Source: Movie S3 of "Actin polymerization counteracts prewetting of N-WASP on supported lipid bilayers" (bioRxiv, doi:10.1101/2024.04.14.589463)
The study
The authors use purified proteins to study how N-WASP, an activator of the actin nucleator Arp2/3, assembles in solution and on supported lipid bilayers, and how it and actin affect each other. The background is the C. elegans oocyte cortex, where transient spots rich in N-WASP, Arp2/3 and actin appear.

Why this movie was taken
It is the bulk-solution experiment with actin, without a lipid bilayer. There are no cells. C. elegans N-WASP (WSP-1, 5 µM, 10% 488-tagged, green) is mixed with actin (3 µM, Alexa 647-labelled, magenta) and unlabelled Arp2/3 (100 nM) in actin polymerization buffer with 150 mM KCl, magnesium and ATP. Confocal time-lapse in one plane close to the cover glass. Panels, judged by colour: left, merge (overlap appears white); middle, WSP-1; right, actin. The printed clock runs from 00:00 to 13:50 min over 84 frames, about 10 s apart. Scale bar 5 µm.

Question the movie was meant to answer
How are WSP-1 and actin distributed in bulk solution when mixed with Arp2/3, and does either distribution change over time?

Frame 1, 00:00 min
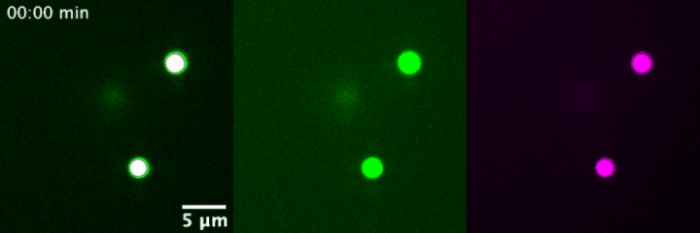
WSP-1 has already condensed with actin into compact, round bodies when imaging begins, so clock zero is probably not the moment of mixing. The two bodies in focus are about 2.5 µm across, and both proteins are concentrated in them. Their smooth, circular outlines suggest liquid-like droplets shaped by surface tension, although one frame cannot show whether they flow or fuse. A faint third patch, visible in both channels, is probably a droplet above or below the focal plane.

WSP-1 also remains as a dilute pool in the surrounding solution, while the actin signal there is very low and no filaments or tails are visible. Display saturation hides how either protein is arranged inside, and the WSP-1 rim in the merge may only reflect unequal signal brightness.

In cells, N-WASP family proteins, once relieved of autoinhibition, bring actin monomers to Arp2/3, which nucleates branches from existing filaments. Multivalent contacts can also cluster N-WASP, raising local nucleation activity. With salt, magnesium and ATP present, actin can polymerize here, but its signal alone does not separate monomers from filaments. Without a membrane to recruit WSP-1, the experiment asks whether the droplets persist, exchange material, or are remodelled as actin assembles.

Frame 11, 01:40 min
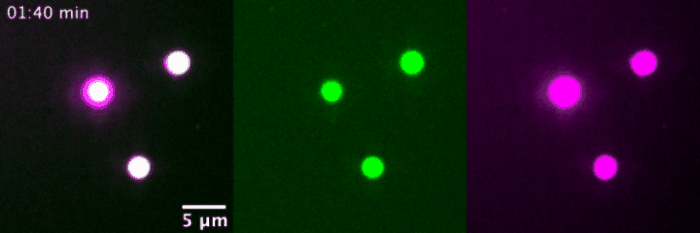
Actin is now building up at the WSP-1 droplets, fastest at one of them. The faint third body was indeed an out-of-focus droplet: it has come into the focal plane by 00:10 and stays there. Over the first minute actin accumulates within all three droplets alike, its bright zone widening from inside the WSP-1 edge until it fills the droplet and the WSP-1 rim disappears, while WSP-1 itself hardly changes. From about 01:20 actin spreads past the WSP-1 edge at the third droplet, and by 01:40 it forms a bright zone about 4 µm wide with a diffuse halo. Its WSP-1 body starts to narrow at the same moment, from about 2.6 to 2.4 µm. The other two keep their full WSP-1 width and have only begun to show a thin actin rim, one-sided at the upper droplet.

Probably WSP-1 first concentrates actin, then activates Arp2/3 at the droplet, and branched filaments grow outward as each new filament offers sites for more branches, which would explain a lag followed by rapid expansion. The uneven timing may reflect chance in early nucleation. Blur from a saturated, brightening core could exaggerate the shell's width, and no individual filaments are resolved.

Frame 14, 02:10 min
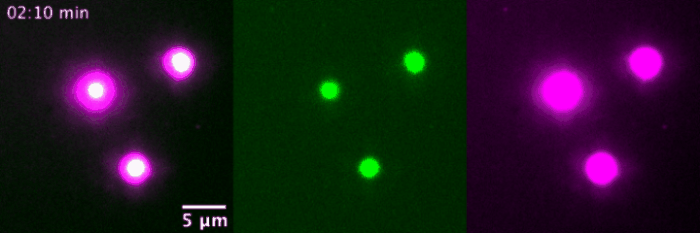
All three droplets are now growing actin shells, and WSP-1 loss spreads to the late starters as theirs appear. Actin around the leading droplet widens from about 4 to 5 µm, with a halo beyond. The two late starters broaden from about 3 to nearly 4 µm, trailing the leader by roughly half a minute, which fits the same self-amplifying assembly after different lags. One late shell is lopsided from the start, and its WSP-1 core has shifted about 0.3 µm away from the thicker side. Uneven growth may be pushing the droplet, as actin networks around beads can break symmetry and generate motion (PMC2738636).

Bright WSP-1 contracts by about 0.3 µm at every droplet and is smallest where the actin shell is thickest. The late cores begin to shrink at about 01:50, just as actin extends past their edges, some 20 s after the leader did the same. Bleaching or a focus shift should affect all three at once, so this staggering ties the loss to each droplet's own actin growth, without showing the mechanism. WSP-1 may be dispersing into the growing network as actin and Arp2/3 compete for the contacts that hold the droplet together, or leaving for solution. A faint WSP-1 haze around the cores would suit either.

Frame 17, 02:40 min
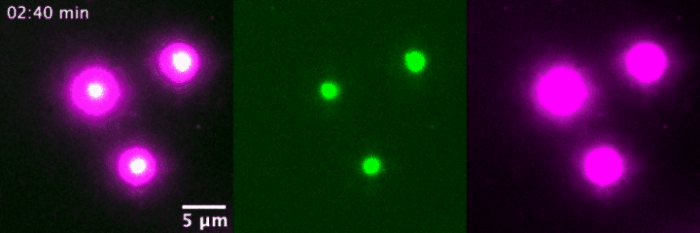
Actin assembly continues outward at all three droplets at a similar pace. In 30 s the leader's bright shell widens from about 5 to nearly 6 µm and the two late starters from about 3.6 to 4.6 µm. Each edge thus advances roughly 0.5 µm, so the late starters neither catch up nor fall further behind. Meanwhile the diffuse actin signal far from the networks falls by a third to a half, with no matching change in dilute WSP-1. This fits free actin being drawn into the networks before supply visibly slows them, although loss of out-of-focus light could also darken the solution. Free barbed ends in 3 µM actin would be expected to elongate several-fold faster, so the edge probably tracks where the branched network becomes dense, with sparser filaments and blur forming the halo. Individual filaments remain unresolved.

WSP-1 does not spread with the actin front. Its core contracts slightly at the late droplet whose shell is more symmetric and is now about as small as the leader's, despite a thinner shell; the other two change little beyond frame-to-frame variation. Core loss therefore does not follow shell thickness closely. WSP-1 in the shell may be too dilute to see. The other late droplet's core remains off-centre.

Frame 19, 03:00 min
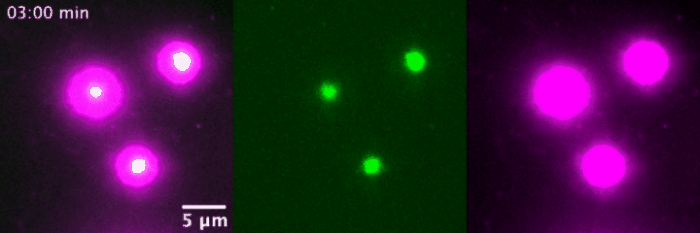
The leading droplet is now losing WSP-1 from its core while its actin shell keeps growing. Its bright WSP-1 area stays near 2 µm until 02:50, then by 03:00 becomes dimmer, smaller and ragged, with a faint haze around it. The two late starters keep compact WSP-1 cores and change little. Core loss is again greatest where actin assembly began first and the shell is thickest, so the mismatch at 02:40 was probably a passing one. This fits WSP-1 being drawn into the branched network or released to solution, though a small focus shift at this droplet could also dim it.

Actin fronts advance about 0.3 µm in 20 s, close to the earlier rate, reaching roughly 6.5 µm across at the leader and 5 µm at the others. A diffuse actin glow also enters beyond the lower late starter and shifts about 10 µm along the field edge within these 20 s. That is too fast for network growth, so it is probably a separate actin-rich body drifting out of focus. The solution on the far side of the leader stays dim, so this haze does not argue against free actin being used up.

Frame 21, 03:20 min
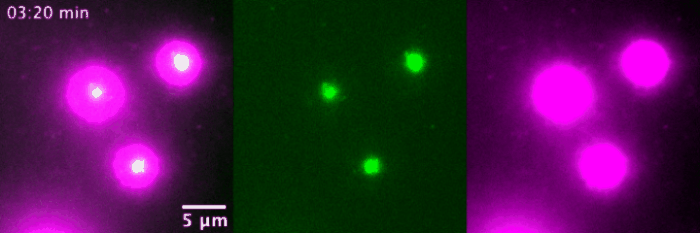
Actin assembly continues around all three droplets while a fourth actin-rich body drifts past the edge of the imaged area. The glow first seen at 02:40–02:50 beyond the lower late starter travels about 20 µm along that edge in 40 s, passing below the lower late starter and brightening into a broad, blurred patch by 03:20 on the leader's side. It is therefore a body moving through solution and towards the imaged plane, rather than a network growing in place. No WSP-1 is visible there, but any core may lie outside the field or out of focus, so this is not evidence of WSP-1-free nucleation. The actin haze between the droplets rises as it passes and falls off behind it, so out-of-focus light accounts for most of the background rise, although sparse filaments may contribute.

The leader's shell reaches about 7.3 µm across and the late starters' about 5.7 µm, with no sign of slowing yet, although the haze makes the last step less certain. The leader's WSP-1 core stays small and ragged with a faint haze, so its loss was not a one-frame dip. The other cores remain bright, with slightly rougher edges.

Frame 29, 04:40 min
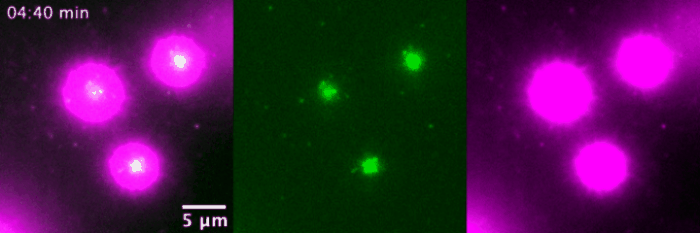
Actin assembly slows sharply at about 03:20–03:30 while the WSP-1 cores become granular. The leader and the lower late starter gain almost nothing in the next 30–40 s and the upper one grows at less than half its earlier rate. By 04:40 the leader's shell is about 7.7 µm wide, after gaining roughly 0.5 µm in 80 s against 0.8 µm in the previous 20 s, and the late starters reach about 6.2–6.7 µm, the upper one inflated by an overlapping glow. Because shells of different age slow within seconds of each other, depletion of a shared pool of monomer or Arp2/3 is more likely than each droplet losing its own WSP-1. Short radial spikes now fringe the shells, clearest at the leader, probably filament bundles extending beyond the dense network.

The leader's core has become a dim, uneven patch with separate specks, and the later cores are becoming ragged with small outlying specks. Expanding actin may be pulling condensate fragments apart rather than simply dissolving them. From about 04:00 small WSP-1 puncta also become clearer between the networks, some with actin; they could be shed fragments, new clusters or particles settling on the glass.

The fourth actin body shifts sideways and another blurred glow enters beside the upper network by 04:20, so drift of out-of-focus networks better explains these and the changing haze than growth in place.

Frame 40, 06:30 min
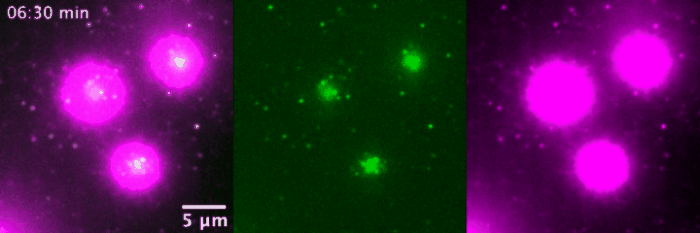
Actin assembly has stopped at all three networks. In 110 s the leader and the lower late starter show no net gain beyond the flicker of passing haze, staying near 8 and 6.5 µm, and the upper one settles to about 7 µm once the glow over it fades; short spikes still fringe them. Early and late networks have levelled off together at different sizes, so a shared limit such as depletion of actin monomers or Arp2/3 is more likely than local loss of WSP-1, especially since the upper late network still has a compact core.

Meanwhile, small puncta containing both WSP-1 and actin roughly double in number and triple in brightness between the networks, most clearly after about 05:50. Many hold their positions and brighten in place, so they are probably clusters forming on or settling onto the glass; fragments shed from the cores would be expected to move outward. None builds a visible micrometre-wide shell. Some specks overlapping the networks may also lie on the glass beneath, which weakens the earlier idea that actin pulls the cores apart. The leader's core nevertheless stays granular, and the lower one becomes more irregular.

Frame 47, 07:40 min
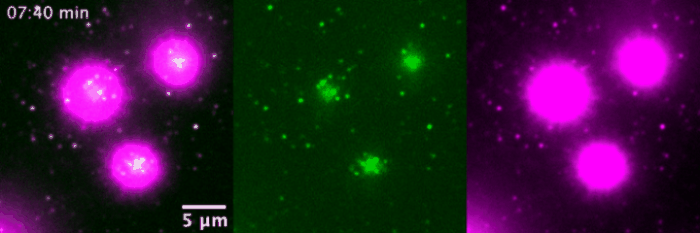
The actin networks stay arrested and their bright zones begin to narrow. Over 70 s none of the shells advances; the bright edges draw in by about 0.3 µm across at the leader and lower network and by about 0.7 µm at the upper one, with the short spikes still present. The arrest persists in networks of different size and age, which fits exhaustion of a shared actin or Arp2/3 pool. Known filament turnover by ATP hydrolysis and monomer exchange could continue unseen beneath the saturated signal.

The actin haze between the networks fades gradually, along with the glow of the out-of-focus body at the field edge. Monomer depletion may contribute, but the paired fading points mainly to less out-of-focus light, or bleaching. Either could also explain part of the inward shift of the edges, so this is not evidence of disassembly.

WSP-1 puncta stay in place, including those overlapping the leader, and those between the networks brighten by roughly half while gaining actin, with fainter ones appearing among them. They are therefore probably immobilized on glass or in network, still accumulating both proteins. The granular cores change little.

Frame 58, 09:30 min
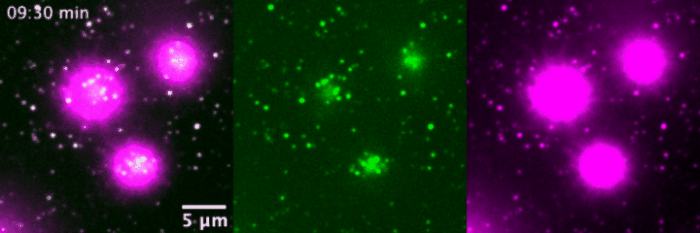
WSP-1 and actin keep accumulating in small puncta while the large actin networks stay arrested. Over 110 s the puncta roughly double in brightness in both channels and many fainter ones become visible, yet none builds a wide shell. They were already sharp and do not become sharper as they brighten, so a focus shift toward the glass does not explain their growth. Probably WSP-1 left in solution is still clustering with actin, but too little actin or Arp2/3 remains for another burst of branched assembly.

Puncta overlapping the leading network brighten in place, alongside those outside it. This further favours many of them lying on the glass beneath, so they should not be counted as fragments of its core. The leader's remaining core is a faint haze, and the upper late core looks less compact.

The actin networks' bright zones narrow a little more, by 0.3–0.5 µm at the leader and lower network and slightly more at the upper one, and the out-of-focus network at the field edge dims. The saturated signal cannot tell slow thinning of the networks from bleaching. Beside the leader, a short rod carries actin and faint WSP-1, possibly a filament bundle binding WSP-1.

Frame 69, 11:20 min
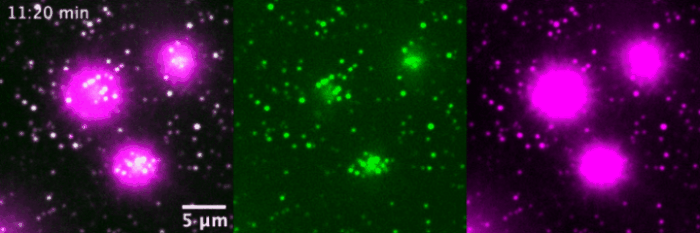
The actin networks are losing signal, most clearly the upper late one, while the small WSP-1–actin puncta brighten by almost another half in both channels. The upper network's brightest zone narrows gradually by about 1 µm, and the others by a few tenths of a micrometre. Its halo and radial spikes remain about as wide, so its filaments seem to thin out in place rather than retract from the edge.

Filament turnover and debranching could release actin to the puncta. No dedicated disassembly factor was added, but the VCA region of N-WASP itself speeds debranching of purified filaments (PMC10152144), so WSP-1 might contribute. Alternatively, the upper network may be lifting away from the glass; its hazy WSP-1 core fits a body sitting higher. A focus change of the whole field is less likely, because the puncta on the glass grow brighter without becoming sharper. Uniform bleaching explains little, because the puncta gain actin.

Beside the leader, the short rod resolves into separate puncta by about 11:00. Other puncta line up on a faint actin line running from the leader, so WSP-1 may be clustering along filament bundles. The leader's WSP-1 changes little.

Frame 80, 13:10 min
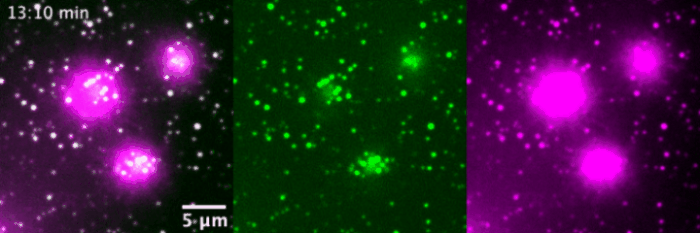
The three actin networks remain arrested and continue to lose signal, with no new growth. The upper network's bright zone narrows again, by roughly 1 µm, while the leader and lower network lose only a few tenths of a micrometre. Their outer haloes and spikes persist, so filaments may be thinning in place. The WSP-1–actin puncta hold their positions, and their brightness rises only slightly, with actin level from about 12:00, which suggests their accumulation has nearly levelled off. With the glass-bound puncta this steady, a focus change is a poor explanation for the narrowing, although the upper network itself could be lifting away from the glass.

A diffuse actin haze crosses the field with no matching WSP-1 rise. From about 11:30 it lies on the outer side of the upper and lower networks; by 12:20 it has passed beneath the lower network, and by 12:50–13:00 it is strongest between the leader, the lower network and the opposite field edge, while the side it came from darkens again. Such movement identifies it as light from another actin network drifting overhead. Actin released by disassembly should spread evenly through solution instead, and no filaments are resolved in the haze to indicate renewed polymerization.

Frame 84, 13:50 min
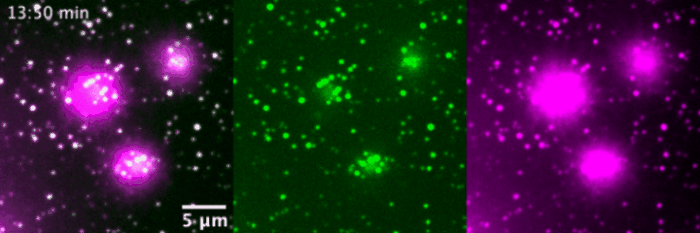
The actin networks go on losing signal to the end, while the puncta have become stationary. Over these last 40 s the bright zone narrows steadily at all three, by about 0.7 µm at the upper network, 0.6 µm at the lower and 0.3 µm at the leader, and none regrows. Part of this at the leader may come from fading haze, but the upper network lies away from it. The WSP-1–actin puncta, both on the glass and overlapping the networks, keep their positions and approximate brightness, so they behave as immobilized clusters rather than freely diffusing or fusing droplets.

The actin haze between the leader and lower network eases and shifts toward the field edge, with no matching change in the puncta, as expected of a passing out-of-focus body rather than steady actin release.

Across the movie, WSP-1 and actin begin together in droplets, actin then builds outward for about two minutes before slowing sharply and stopping, and WSP-1 stays central but becomes dim or granular. Probably a shared actin or Arp2/3 supply ran low; the later narrowing may be slow network thinning, bleaching or lifting from the glass, which the saturated signal cannot separate. Whether actin assembly itself dispersed the WSP-1 cores would need a control without actin polymerization.

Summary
WSP-1 and actin start together in round, droplet-like condensates about 2.5 µm wide (00:00), and actin keeps accumulating inside them for the first minute. From about 01:20, actin extends past the WSP-1 edge, first at one droplet and 20–30 s later at the other two. The actin shells then widen at similar rates, slow sharply and together at about 03:20–03:30 and stop by about 05:00, at roughly 8 µm for the leader and 6.5–7 µm for the others, fringed with radial spikes. WSP-1 does not follow the front: each core starts to shrink as its own shell appears (01:30 at the leader, 01:50 at the others) and becomes ragged or granular by 04:40. Small puncta containing both proteins appear from about 04:00, brighten in place until about 12:00 and stay put. From about 06:30 the bright zones of the networks narrow slowly, to the end of the movie.

Probably WSP-1 activates Arp2/3 at the droplet, and branching amplifies itself until a shared actin or Arp2/3 supply runs low. Filaments and Arp2/3 activity are not directly resolved. Late signal loss, strongest in the upper network, could be thinning, bleaching or lifting from the glass; the puncta do not sharpen as they brighten, which argues against a focus change of the whole field.

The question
WSP-1 and actin are initially concentrated in the same condensates, and both distributions change. Actin expands into a broad shell while WSP-1 remains central, contracts and becomes granular, so the two largely separate in space; later they also share small puncta. The movie answers this clearly for the imaged plane: 00:00 shows colocalization, 01:40–02:40 the outward actin growth, 04:40 the granular cores, and 09:30–13:50 the puncta. It answers only partly whether WSP-1 leaves the cores, because saturation, focus and puncta on the glass obscure it. It does not show causation: no condition lacking Arp2/3, WSP-1 or actin polymerization appears here, and only three droplets are followed. In the study's companion movie of WSP-1 alone in bulk, the settled droplet, about 1 µm wide, stays round and compact for tens of minutes, which fits a role for actin but is not a matched control.

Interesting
1. Droplets start actin growth at different times, then grow at similar rates and slow within seconds of each other. Dilute actin signal dims by a third to a half at 02:10–02:40, just before the slowdown. This suggests chance initiation followed by a shared limit. Confidence is moderate, with three droplets and drifting out-of-focus haze. Vary Arp2/3 and seed concentrations across many droplets, and add fresh actin or Arp2/3 after arrest.

2. WSP-1 cores shrink as actin surrounds them, each in step with its own shell and earliest at the leading droplet. Network stress or competition for binding contacts could disperse the condensate. Confidence is high that the cores change, but low on the mechanism, since some specks lie outside the core plane. Compare latrunculin or CK-666 treatment using unsaturated z-stacks, and test core fluidity by FRAP.

3. Late WSP-1–actin puncta accumulate without building wide shells. They may be too small to sustain branching, starved of actin or Arp2/3, or simply adsorbed; faint specks also appear near the glass with WSP-1 alone. Confidence is high that they grow and persist, but low on why they stay small. Compare passivated glass, label Arp2/3, and add fresh actin in a second colour.

